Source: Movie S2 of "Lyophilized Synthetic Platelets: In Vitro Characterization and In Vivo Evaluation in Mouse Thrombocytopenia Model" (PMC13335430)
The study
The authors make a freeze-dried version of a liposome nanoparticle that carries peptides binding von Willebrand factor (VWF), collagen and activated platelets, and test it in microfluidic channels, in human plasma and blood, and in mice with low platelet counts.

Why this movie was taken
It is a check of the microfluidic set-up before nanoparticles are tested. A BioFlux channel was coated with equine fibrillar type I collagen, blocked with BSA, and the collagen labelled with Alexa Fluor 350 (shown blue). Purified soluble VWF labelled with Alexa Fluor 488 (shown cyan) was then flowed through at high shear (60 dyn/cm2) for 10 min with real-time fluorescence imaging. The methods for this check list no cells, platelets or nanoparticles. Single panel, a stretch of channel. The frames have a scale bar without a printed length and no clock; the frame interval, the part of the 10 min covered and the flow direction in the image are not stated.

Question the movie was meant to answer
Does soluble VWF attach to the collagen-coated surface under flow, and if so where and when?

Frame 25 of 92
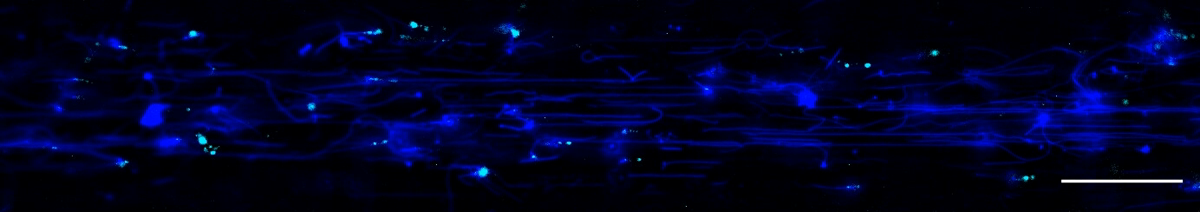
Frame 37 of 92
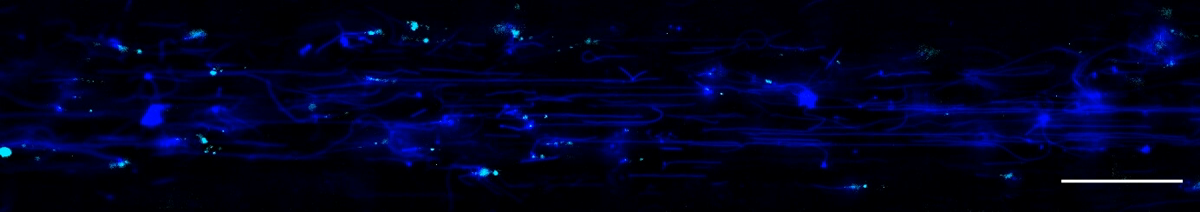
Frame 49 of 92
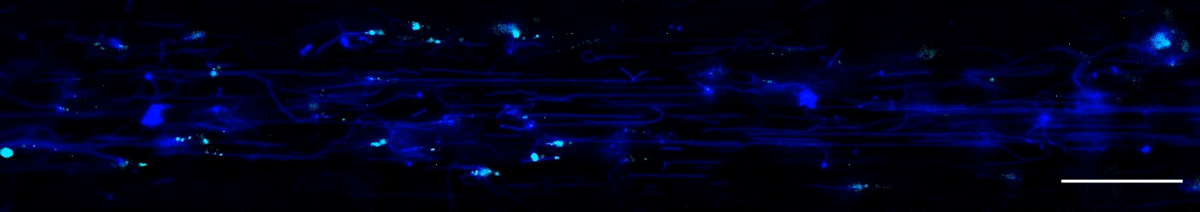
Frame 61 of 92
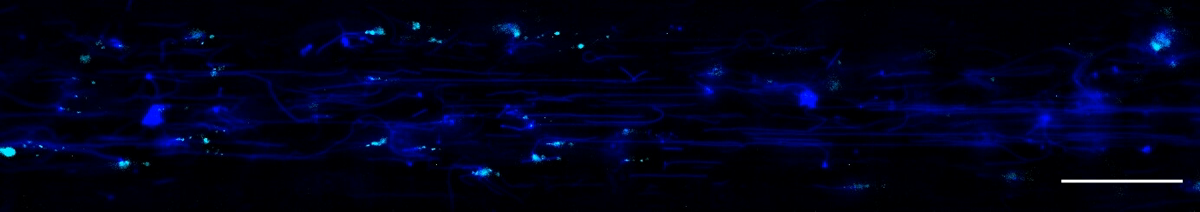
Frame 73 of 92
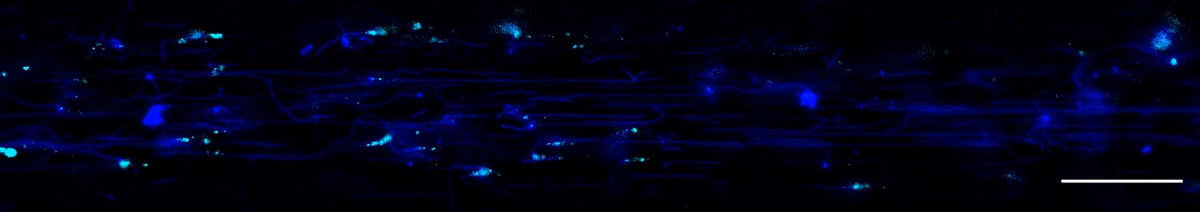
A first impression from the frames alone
Captured VWF seems to seed further capture, so deposition shifts from new sites to old ones. Frames: large additions repeatedly land on or against earlier VWF. Examples are the scale-bar knot filled by frame 45 and recharged near 61 and 82, and the compact deposit just downstream of it by frame 92. The notes measured 43% of landings on existing VWF against about 10% for nearby random positions, rising with time. Known from other work: VWF self-associates on immobilized VWF. Inference: positive feedback would give a few large hubs instead of a coat. A fixed set of unusually sticky collagen sites could give the same pattern, and so could the simple growth of area already labelled.

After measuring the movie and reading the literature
Clotting protein keeps landing on same collagen spots
Clumps of a blood-clotting protein land again and again on the same spots of a collagen surface, but in this movie the rise over time is what a fixed set of sticky spots would give, so it does not show that captured protein attracts more.

The decisive experiment, a second VWF colour with collagen binding blocked, is not in this paper, so why VWF lands where it does stays untested. What can be tested is whether the movie carries the signature of seeding. It does not.

The observation itself is sound. Of 301 strict landings, 159 fell within 4 pixels of visible VWF and 237 within 4 pixels of any earlier VWF. By period the share on visible VWF was 0.43 to 0.65, against 0.07-0.11 at random places of the same height and 0.09-0.14 at places of equal collagen brightness. Nineteen of 120 sites hold 122 of the landings. The knot near the scale bar fills around frames 43-46 and is recharged at 61 and 82.

The first reader inferred seeding from the rise over time. A fixed set of capture sites gives that rise too, because more have been used. Shuffling landing times among the same positions, and respecting the detector's dead time, predicts about 183 landings on old sites; 187 were seen (p=0.08). An uncorrected shuffle had given p=0.001, so a small excess cannot be wholly dismissed. The landing rate is flat after start-up and signal does not gather into fewer hubs.

Pixels carrying VWF captured 2.7 times more than faded ones when pooled, which favours seeding. Compared within the same sites the ratio is 0.80, and modelled loading shows no excess over shuffling. Faded sites may still hold bleached VWF, which limits this test. Simulations would usually have revealed recent-deposit seeding of a fifth of landings, but not of a tenth, and only half the time with long memory. Permanent seeding proportional to past landings cannot be told from fixed sites by order alone.

Fixed sites are not fully explained either. Collagen brightness predicts them weakly, and 53 of 100 bright cells were never used. Site shape or height into the flow is a guess.

M3 and M4, with nanoparticles, repeat the clustering. They also show quick same-site repeats, 2.84 and 1.73 times shuffled, which constant sites do not predict and M2 lacks (31 pairs against 29.7 expected). Pieces of one clump, sliding, particle bridging or self-association could cause them.

The paper uses M2 only to show VWF assembling on collagen. The S6 and S7 pictures could not be displayed. VWF adding to surface-held VWF, on collagen and under flow, is long known and reviewed in PMC3488313. What remains is one field's landing statistics.

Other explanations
1. Self-association seeding further capture: about 20% that it contributes measurably in M2, under 10% that it dominates. For: known biochemistry; short-lag repeats (3-5 sampled frames, i.e. 12-20 file frames) 33 pairs at 2.84x shuffle in M3 and 43 pairs at 1.73x in M4. Against: in M2 lags 3-5 give 31 pairs vs 29.7 expected and lags 6-10 give 50 vs 46.7; within-site test negative. Power: simulated recent-deposit seeding of 20% of landings (decay 4 frames) was detected in 75% of runs, 30% in 100%, 10% in only 30%; 30% seeding with decay 30 frames in 52%. Weak or long-memory seeding is not excluded. Permanent seeding in proportion to past landings leaves the same shuffled order as fixed sites; only the flat rate argues against it, and not if supply limits.

2. Growth of labelled area alone: rejected as sole cause; same-height and collagen-matched nulls give 0.07-0.14 where 0.43-0.65 is seen.

3. Flicker or rearrangement: inflates loose counts. All 633 events show 199 pairs at lags 3-5 vs 153.5 (p<0.002); strict events 31 vs 27.5, p=0.27. Unmerged losses, 1243, exceed the 633 merged gains, so the two are not directly comparable. Does not explain compact arrivals.

4. Clumps arriving in pieces, sliding or spreading after capture: possible cause of the M3/M4 short-lag excess. In M2 later landings are to the right of earlier ones 103:77, weak.

5. Bleaching: 'faded' sites may hold dark VWF, which weakens both the loaded-versus-faded test and the 85 vs 5 contrast as evidence against seeding. Isolated deposits fall to 0.39 in 3 frames and 0.02 in 12 (n=46); loss and bleaching cannot be separated.

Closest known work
Nearest, opened: PMC3488313, a review. It describes Savage et al. 2002 (fluid-phase VWF associating with VWF immobilised on collagen or glass, A3 role questioned), soluble VWF reversibly self-associating on a VWF-coated surface under flow, and VWF fibre networks on collagen (Barg 2007). Same: soluble VWF adding to surface VWF. Different: networks and platelet adhesion there; discrete clumps with a landing map over time here. Left as new: only the measured landing statistics of one field, not a mechanism.

PMC4522708 (opened): endothelial VWF strands self-associate into thick fibres and clumps under flow; different source, surface and geometry.

PMC7488753 (opened by passages): platelets on immobilised VWF act as nucleation centres for soluble VWF; no platelets are listed here. It cites Colace and Diamond 2013 on VWF fibres on collagen, which searches did not return and I did not read.

PMC5660260 (not opened; abstract): VWF margination, stretching and adhesion.

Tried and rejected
Loose event list (633) as evidence of memory: excess lost with flicker filter. Area growth alone: rejected. Hub concentration: none. Pooled 2.7-fold loaded-versus-faded ratio as evidence for seeding: becomes 0.80 within sites. Uncorrected shuffle, total excess p=0.001: null could place same-site pairs inside the 2-frame merge window that the data cannot hold; corrected p=0.08. Collagen brightness as full explanation: too weak. First simulations used one run per setting; replaced by 40 runs each, 5% false positives without seeding. Red-pixel null in M3/M4: confounded because particles bind VWF and collagen. Early landings on old sites in the first quarter exceed uncorrected shuffle in all three movies (M2 0.29 vs 0.21, M3 0.31 vs 0.21, M4 0.35 vs 0.25) and late ones fall below it in M3 and M4 (0.68 vs 0.74, 0.76 vs 0.82): against perfectly constant sites, but the opposite of seeding that builds up.

